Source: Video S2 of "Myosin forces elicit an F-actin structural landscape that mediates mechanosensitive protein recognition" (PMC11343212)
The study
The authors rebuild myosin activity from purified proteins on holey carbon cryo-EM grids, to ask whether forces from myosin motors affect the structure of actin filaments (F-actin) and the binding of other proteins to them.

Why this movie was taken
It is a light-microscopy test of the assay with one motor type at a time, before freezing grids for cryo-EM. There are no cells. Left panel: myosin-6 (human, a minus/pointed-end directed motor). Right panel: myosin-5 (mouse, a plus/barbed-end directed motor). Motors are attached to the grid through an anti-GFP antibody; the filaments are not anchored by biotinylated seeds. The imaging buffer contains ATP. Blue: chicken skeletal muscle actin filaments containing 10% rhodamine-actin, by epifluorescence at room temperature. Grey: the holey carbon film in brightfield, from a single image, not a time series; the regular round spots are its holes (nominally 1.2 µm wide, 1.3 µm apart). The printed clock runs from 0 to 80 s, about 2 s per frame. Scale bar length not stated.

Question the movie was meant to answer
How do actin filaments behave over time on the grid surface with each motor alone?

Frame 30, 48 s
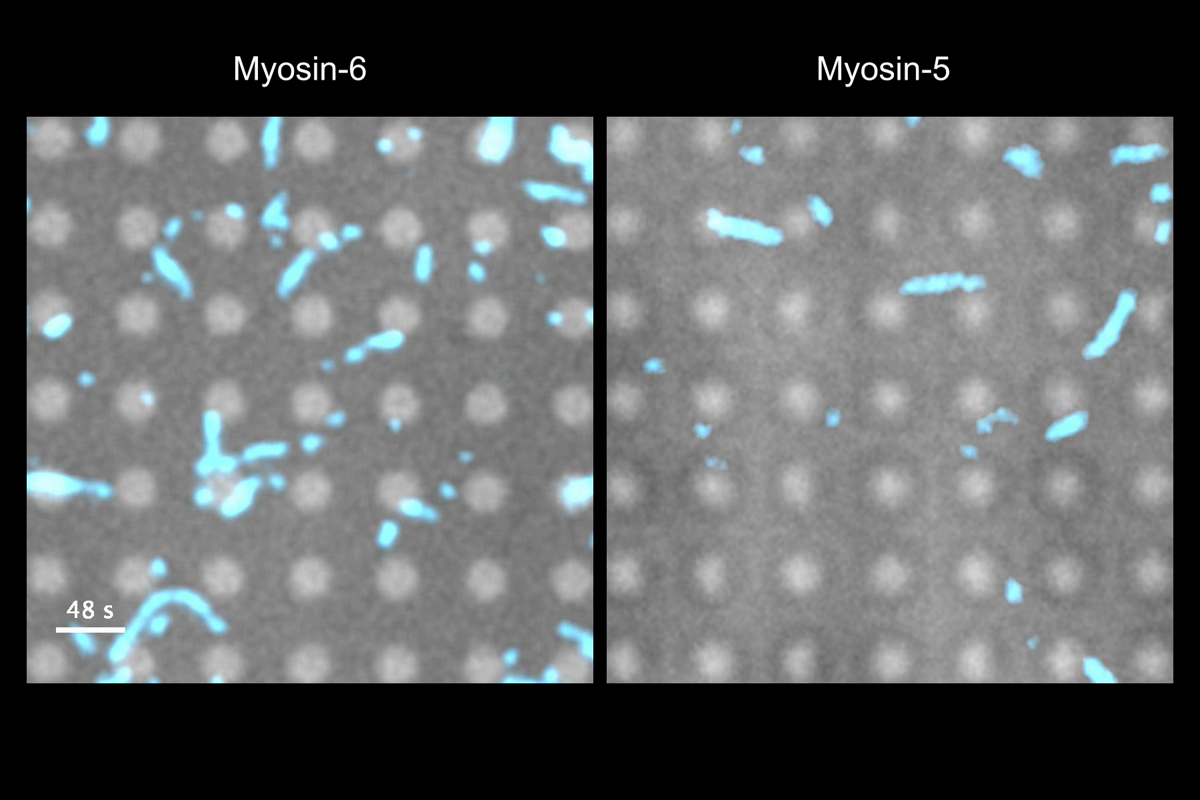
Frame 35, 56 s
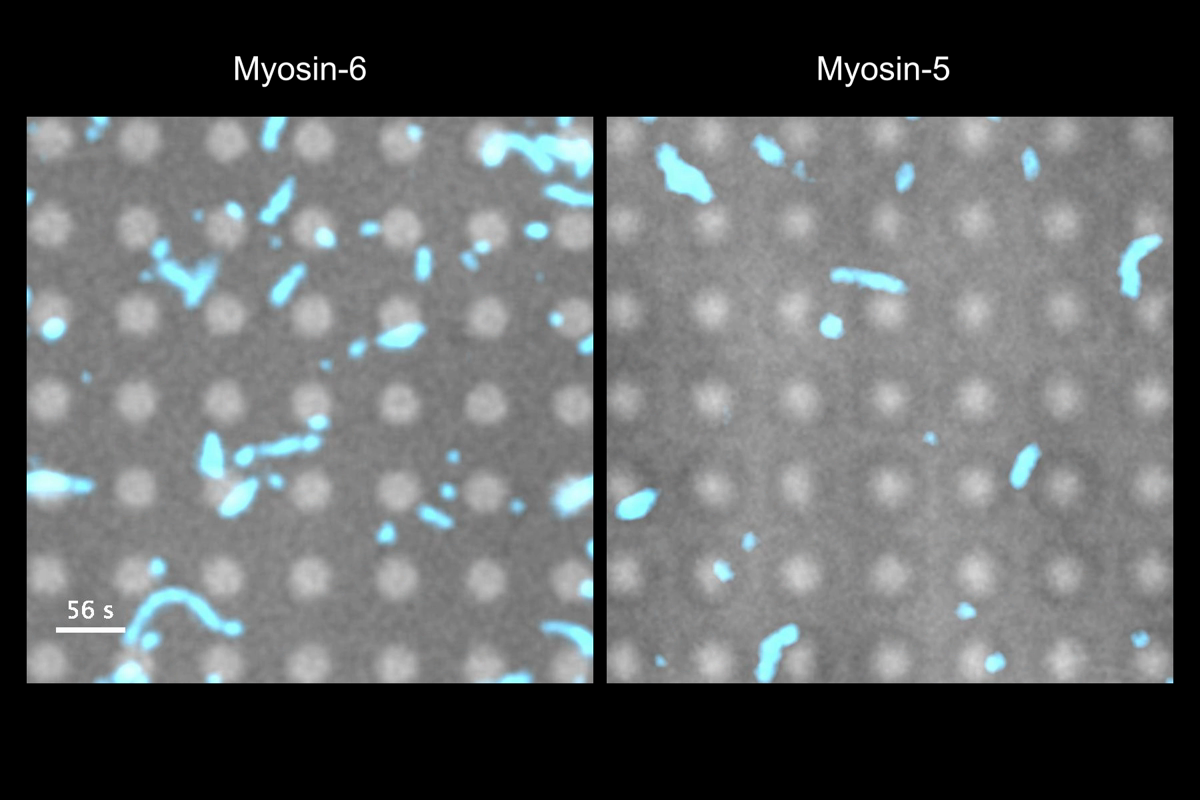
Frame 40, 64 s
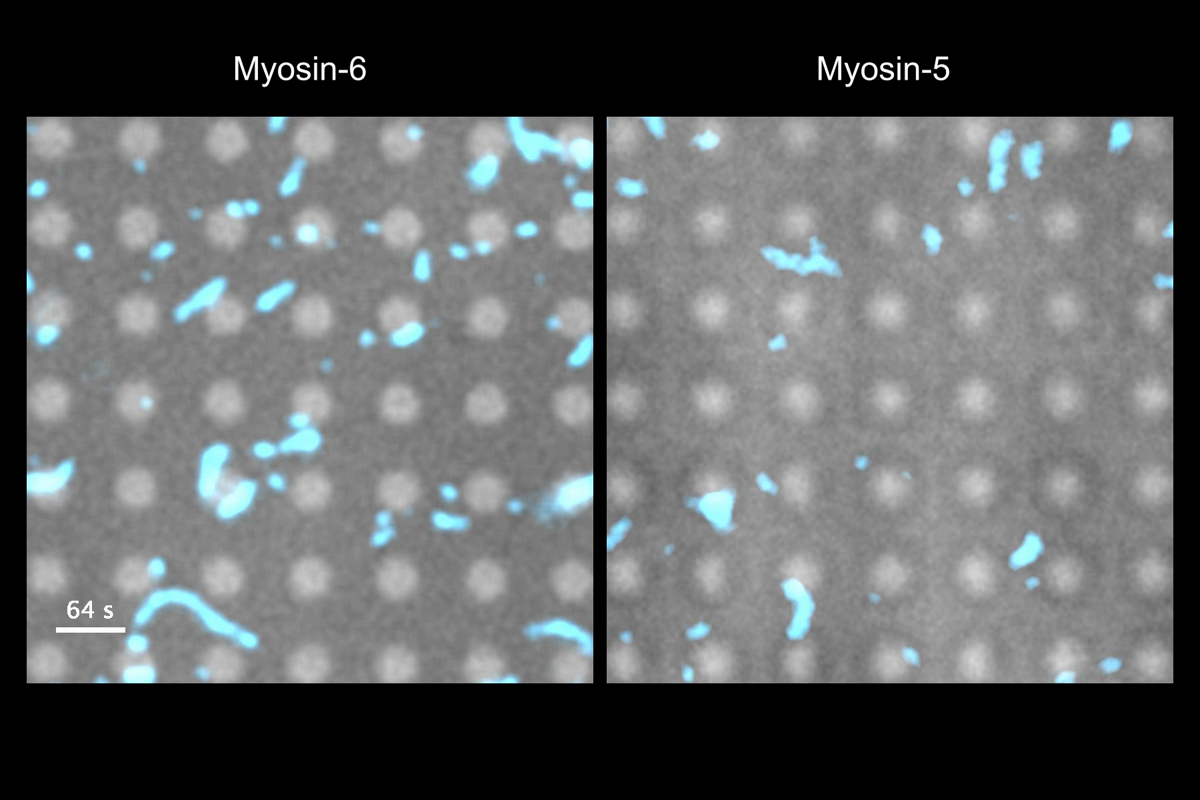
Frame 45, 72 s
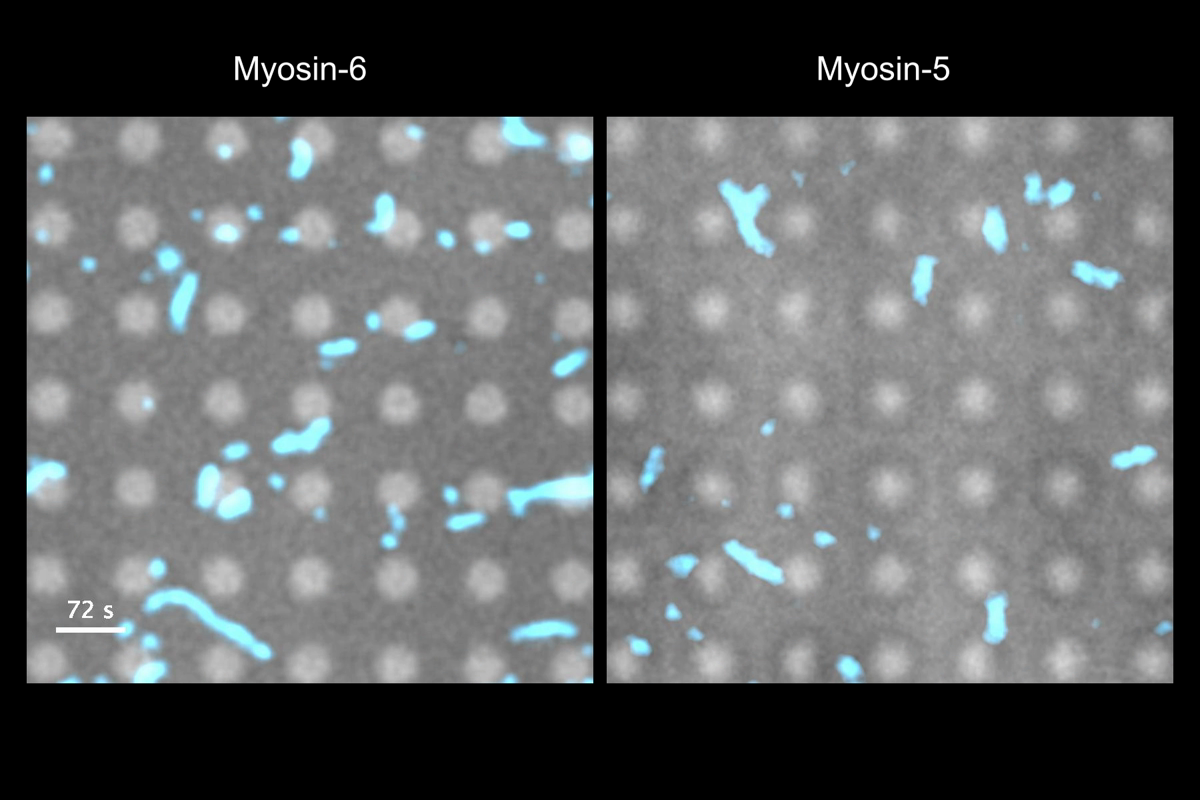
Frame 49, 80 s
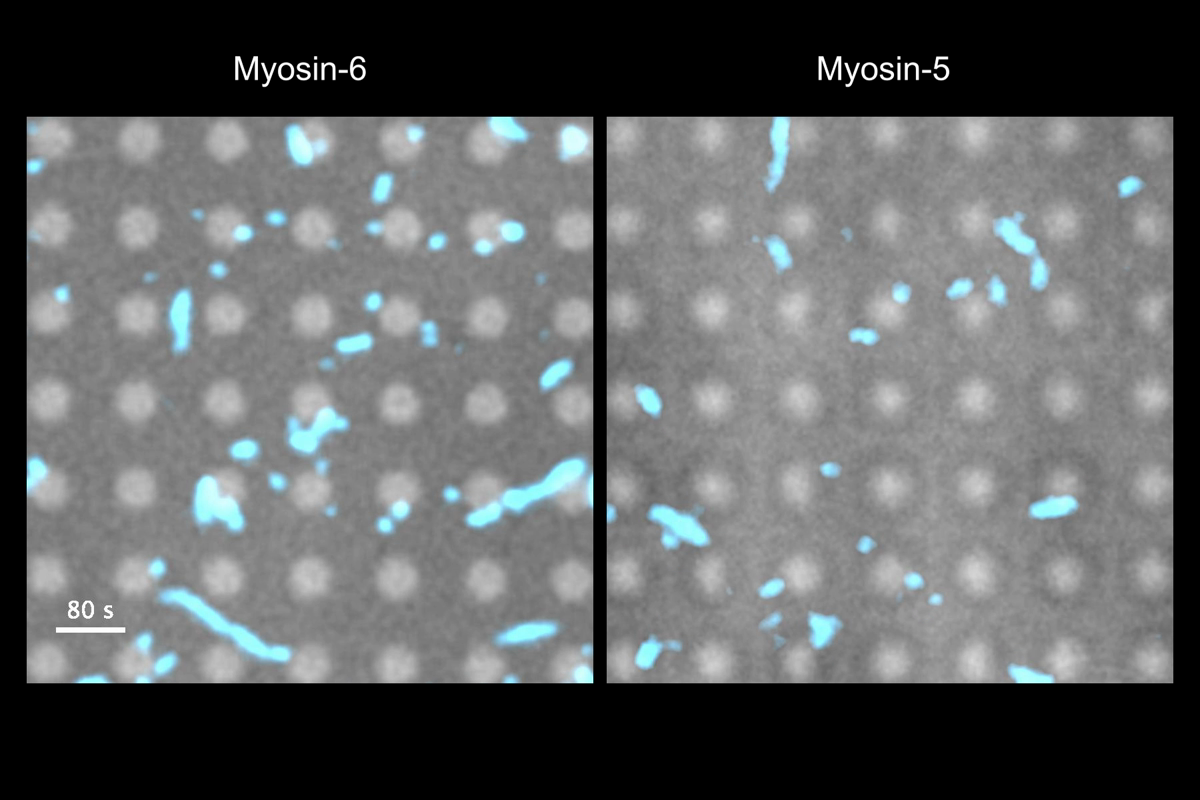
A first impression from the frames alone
One filament apparently swings twice about its leading end, then glides on with the same end in front. Seen: until 52 s the filament creeps toward its lower end. At 56 s it makes a V whose vertex lies at that end, and by 58 s only the opposite-leaning arm is left. It then creeps lower-left with the lower end still leading. At 70 s it blurs into a fan and stands upright, again with the lower end nearly in place. From 72 to 80 s it moves down, lower end first, by roughly 0.6 µm. Known: a filament held at one point can swivel, and a motor moves actin in one polarity only. Inference: the body was released while motors at the leading tip held on, and polarity survived both swings. A lone motor would be expected to end up at the trailing end, so a hold at the leading end suggests freshly captured motors or a special tip contact. This sharpens the notes' reading of an arm being exchanged.

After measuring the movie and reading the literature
A gliding actin filament twice swings its tail
On a myosin-6 surface, what looks like one actin filament twice lost its grip along its body and swung round a point close to its front tip, then carried on gliding with the same end in front.

Myosin-6 fixed to a surface pulls actin along with one end always in front. The reader thought one filament twice swung its body about that front end and then glided on unchanged. The pixels show this for 2 of 2 swings of one filament in one movie. Raw unclipped frames, faster sampling and an end marker are missing, so that it is a single filament is inferred, and the cause is untested.

In the first swing (54-58 s) the leading tip shifted 0.2 µm while the rear moved 2.3 µm and the heading turned from 50° to 145°. In the second (68-72 s) the tip shifted 0.3 µm, the rear 1 µm, and the heading turned from 146° to 103°. The least-moved point lay 7-12% and 12-18% of the length behind the leading tip, at three thresholds. The frame within each swing is a V, then a fan, converging there. Length and area matched around the swings, the same end led at 58, 63 and 75 nm/s, and change elsewhere was not raised.

The simplest account is a front held by one or a few motors while the body comes loose. The tip pointed toward the later direction before both swings, as elastic straightening would predict. But both swings overshot that heading, and a similar bend in frames 46-47 gave no swing, so the drive is only suggested. A special tip contact is unnecessary: at about 65 nm/s a lone motor moves 0.13-0.26 µm during a swing and needs about 30 s to reach the rear.

Exchange of two filaments is not strictly excluded. The old arm in the V is not measurably dimmer and lit light rises about 37% on a clipped display. Exchange would need matched lengths and tip positions twice, where only two clean landings were detected in 80 s. A two-filament bundle is possible. A neighbour came loose during the second swing, so a local trigger may be shared.

Videos S3 and S4 do not test this. The passages read report only gliding for Video S2; Figs 1 and 2 and the supplement captions do not show it. Nearest is fishtailing: pinned microtubules on kinesin bend, detach and straighten repeatedly (PMC9719553). What is left is a myosin-6 and actin example with a creeping hold, of modest interest.

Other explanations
1. Two filaments exchanging (about 8%). For: both arms of the V bright, lit light up about 37%, which the clipped display cannot resolve. Against: it needs a matched length and tip position within about 4 s, twice, while the detector found only 2 clean landings over 400 px area in the panel in 80 s, one of them probably the neighbour re-landing. That detector misses landings onto occupied places, so the rate is a lower bound.
2. A bundle of two filaments (about 10%). For: thin tip and thicker body in most frames; V at frames 18-19, then a short piece separates. Against: thresholded area steady through both swings. It would still swing about the leading end.
3. Flow, drift or focus (about 2%). Against: outside change not raised. But a neighbour came loose in frame 43 and an object of equal size (area 701 vs 709) appeared about 2.4 µm away in frame 45, so a local shared trigger for swing 2 is not excluded.
4. A dead motor or surface defect as the hold: not separable from an active motor here; the tip creeps before and after, which only argues against a lasting pin.

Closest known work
Nearest: PMC9719553 (passages opened), microtubules gliding on kinesin-1. It states that when the leading tip is pinned the filament buckles, detaches from the motors and straightens, and the process begins again ("fishtailing"). Same: hold at the leading end, bending, release, repeat. Differs: microtubule and kinesin, a pinned tip; here actin and myosin-6, with a tip that keeps creeping and a new glide direction. What is left as new is only this actin and myosin-6 example.
PMC12056559 (passages opened): simulated actin pinned at one end on motors, rotating or beating; permanent pin, no release and recapture found in the passages read.
PMC5524339 (opened): intermittent actin sliding with a non-motile myosin; no leading-end swing found in the passages returned.
Swivelling about a single motor is established in gliding assays from general knowledge; primary papers not opened.

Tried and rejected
Brightness as a test of one versus two filaments: clipped display, not decisive, and the old arm's lack of dimming leans against the single-filament reading. Automated end-pivot search: recovered both swings, but on the fast myosin-5 side mostly flags filaments gliding one body length, and most other myosin-6 hits are clusters, so no rate of leading versus trailing pivots is claimed. Possible earlier swing at frames 17-22: confounded by a short piece that separates, not counted. Threshold 25 merges neighbours in frames 31, 34 and 45, so its body directions there were not used. Polarity cannot be read: no end marker.

